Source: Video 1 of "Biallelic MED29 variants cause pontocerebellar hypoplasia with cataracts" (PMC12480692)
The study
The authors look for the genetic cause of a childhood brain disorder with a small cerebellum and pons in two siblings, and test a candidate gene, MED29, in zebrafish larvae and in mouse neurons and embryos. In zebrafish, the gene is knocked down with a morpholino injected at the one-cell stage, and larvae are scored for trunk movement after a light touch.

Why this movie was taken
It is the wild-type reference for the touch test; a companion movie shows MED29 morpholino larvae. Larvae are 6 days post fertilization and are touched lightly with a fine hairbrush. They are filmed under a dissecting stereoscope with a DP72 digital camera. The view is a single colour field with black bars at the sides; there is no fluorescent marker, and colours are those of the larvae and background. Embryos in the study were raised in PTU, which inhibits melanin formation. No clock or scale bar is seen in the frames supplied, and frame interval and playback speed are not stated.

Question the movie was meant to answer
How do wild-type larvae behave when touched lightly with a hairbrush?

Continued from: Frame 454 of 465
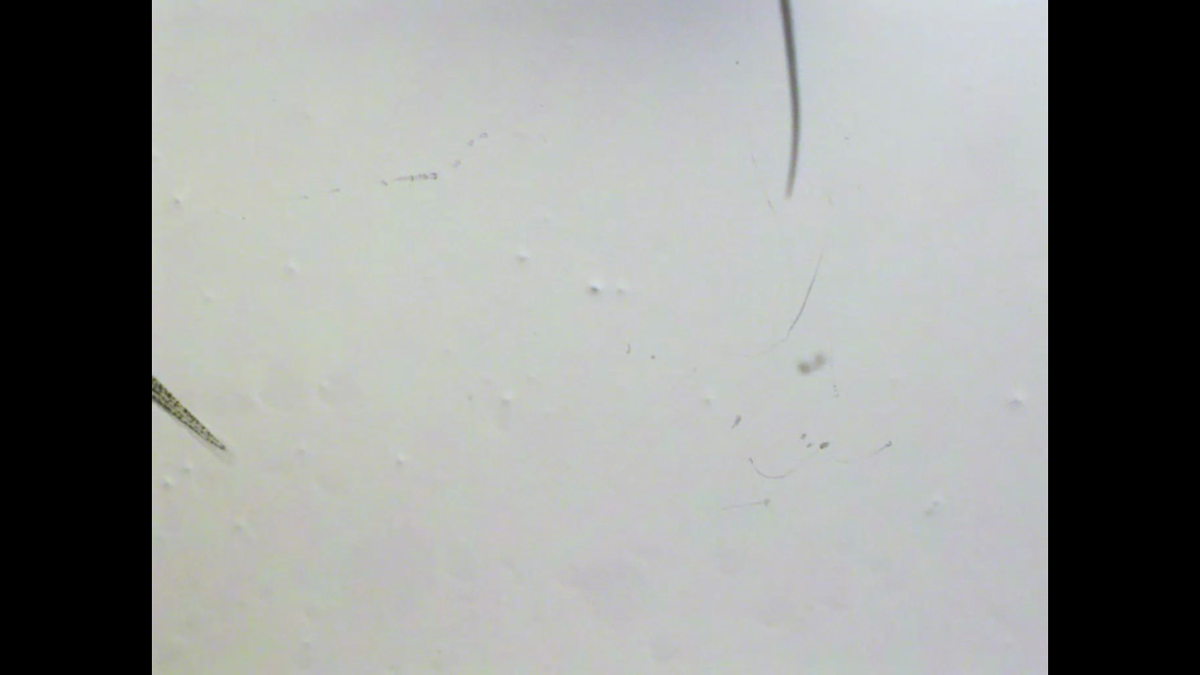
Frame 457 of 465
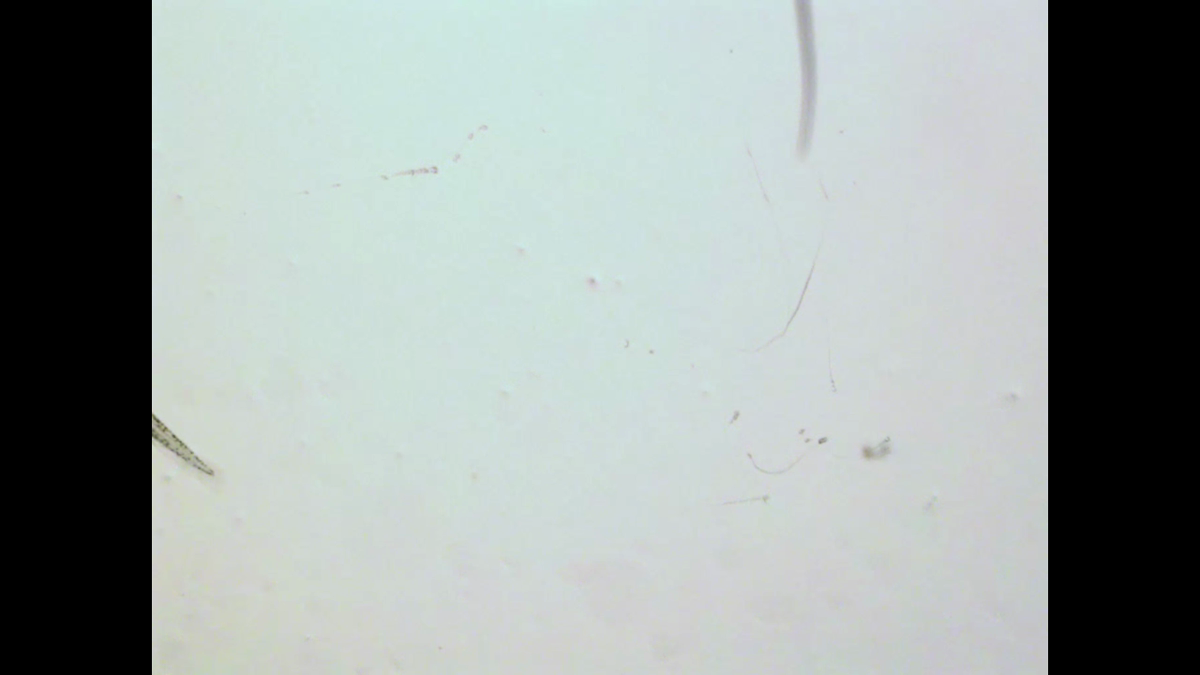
The remaining larva's escape circuit still has no visible output, even as the hair probably pulls free of the water. The hair turns broad and pale, and the shading around its upper shaft disappears, so the earlier note put the lift slightly too early: it was probably completed only now. The loose clump, which had been moving toward the hair, is now carried away from it, as expected when a raised surface is released and the water flows back.

The tail-only larva shifts mainly sideways, opposite to the small movement of marks on the dish, so its displacement is real. Its tail stays straight and at nearly the same angle, which favours passive carriage by this flow over a muscle-driven stroke, although its head and trunk are out of view. Lateral-line and inner-ear hair cells could sense the surge, but without a visible bend or departure there is no sign that it recruits the escape neurons.

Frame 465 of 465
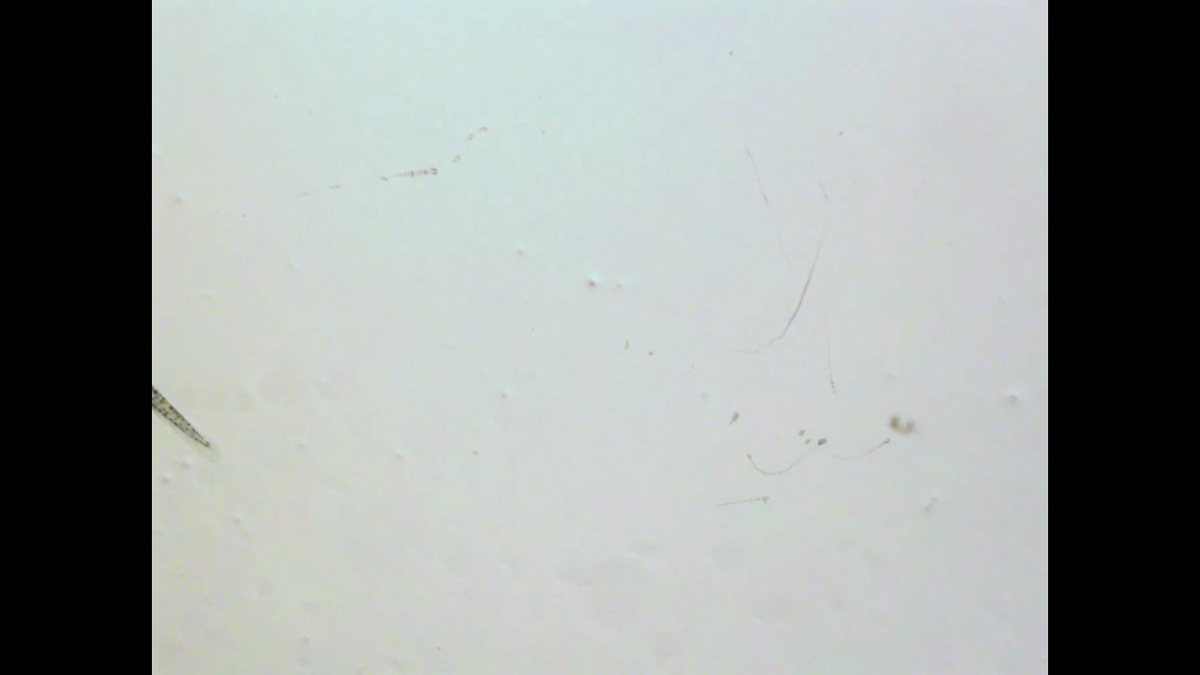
The last larva's escape circuit stays silent to the end. Its visible tail comes back sideways in two steps, the second as the hair disappears, and largely undoes the shift made when the hair pulled free, staying straight at nearly the same angle. The loose debris also turns back, but only in the second step. A return without bending fits water sloshing after the lift, at different times in different places, better than muscle, although a weak movement by the hidden trunk cannot be excluded. With no departure, this is not an escape, and without a touch it is not a failure either.

Overall, four of the five larvae swam away, at least three after probable direct touch, showing an intact pathway from skin through central circuits to trunk muscle. In other work, touch on the trunk can drive a robust turn through circuits within the cord (PMC4904276), so these escapes do not by themselves prove the hindbrain part. A new image comes only about every four frames throughout the movie, so latency and bend speed cannot be read reliably. A weaker response in morphants could therefore reflect sensory, neuronal or muscle defects, and would not by itself show a cerebellar one.

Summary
A wild-type larva's touch escape runs from sensory endings in the skin through hindbrain and spinal circuits to trunk muscle. In other work, trigeminal neurons serve the head, and Rohon-Beard and dorsal root ganglion neurons serve the trunk. Touch can recruit the Mauthner cell or its analogs, depending on age and place (PMC6449028), and trunk touch can also drive a turn through circuits within the cord (PMC4904276). A one-sided bend is followed by swimming.

With no clock, times are frame numbers, and a new image comes only about every four frames. Five larvae, two only partly in view, rested with straight trunks while the hair approached (1–161), broke the surface (about 176) and lay over one flank (to 206). At 240 the hair pushed that larva against its neighbour; at 244 one larva was caught in a blurred S-shaped swim more than a body length away, and the other's tail was leaving at the opposite side. A third larva stayed still under the hair until 378, was folded into a tight arch at 379, and was gone by 382. The solitary larva had the hair over its flank from about 424, showed a blurred tail at 439 and had left by 442. The tail-only larva, never probed, was shifted with no visible bend and remained at 465. Near misses and surface disturbance triggered no clear escape.

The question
Wild-type larvae rest until touched, then respond with a rapid escape that carries them out of view. Four of five left, three after probable direct touch and one probably set off by its neighbour. The movie answers this clearly as a yes-or-no response, but only partly as a description of the movement. Departures fall between 243 and 244, 378 and 379, and 441 and 442. The swim is seen once (244) and a tight bend once (379), both blurred; a further tail blur (439) may be an early bend or passive levering. One swim covered more than a body length within one image interval. Contact is usually inferred, and the hair could lie over a flank for some time before the escape. First-bend direction, latency, true speed and full swim distance cannot be read, and a few larvae give no response rate. In the companion morphant movie, larvae also swim when probed, but one was still in view some 60 frames after leaving its place. This fits the authors' description of reduced acceleration, if both movies play at the same speed.

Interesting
1. The larvae tolerate a slow or steady hair, then leave abruptly. Trunk touch neurons may favour rapid indentation, or the force may simply have crossed threshold late. Moderately sure of the delay, unsure of the cause. Test: calibrated probes at different speeds, with high-speed video and calcium imaging of touch and Mauthner neurons.

2. The paired neighbour leaves within the same image step as the pushed larva, toward the opposite side, while more distant larvae stay. Body contact or a wake sensed by the lateral line could spread the escape. Sure of the joint departure, unsure of the route. Test: vary spacing, add a clear barrier, or ablate lateral-line hair cells.

3. Whole larvae lie on their flanks with much yolk remaining and no obvious swim bladder, which is unusual for 6 days. Slow development or failed inflation, possibly linked to rearing or PTU, could alter posture and swimming. Fairly sure of the posture, less of the bladder, unsure of the cause. Test: stage untreated and PTU-treated siblings and score inflation and balance.

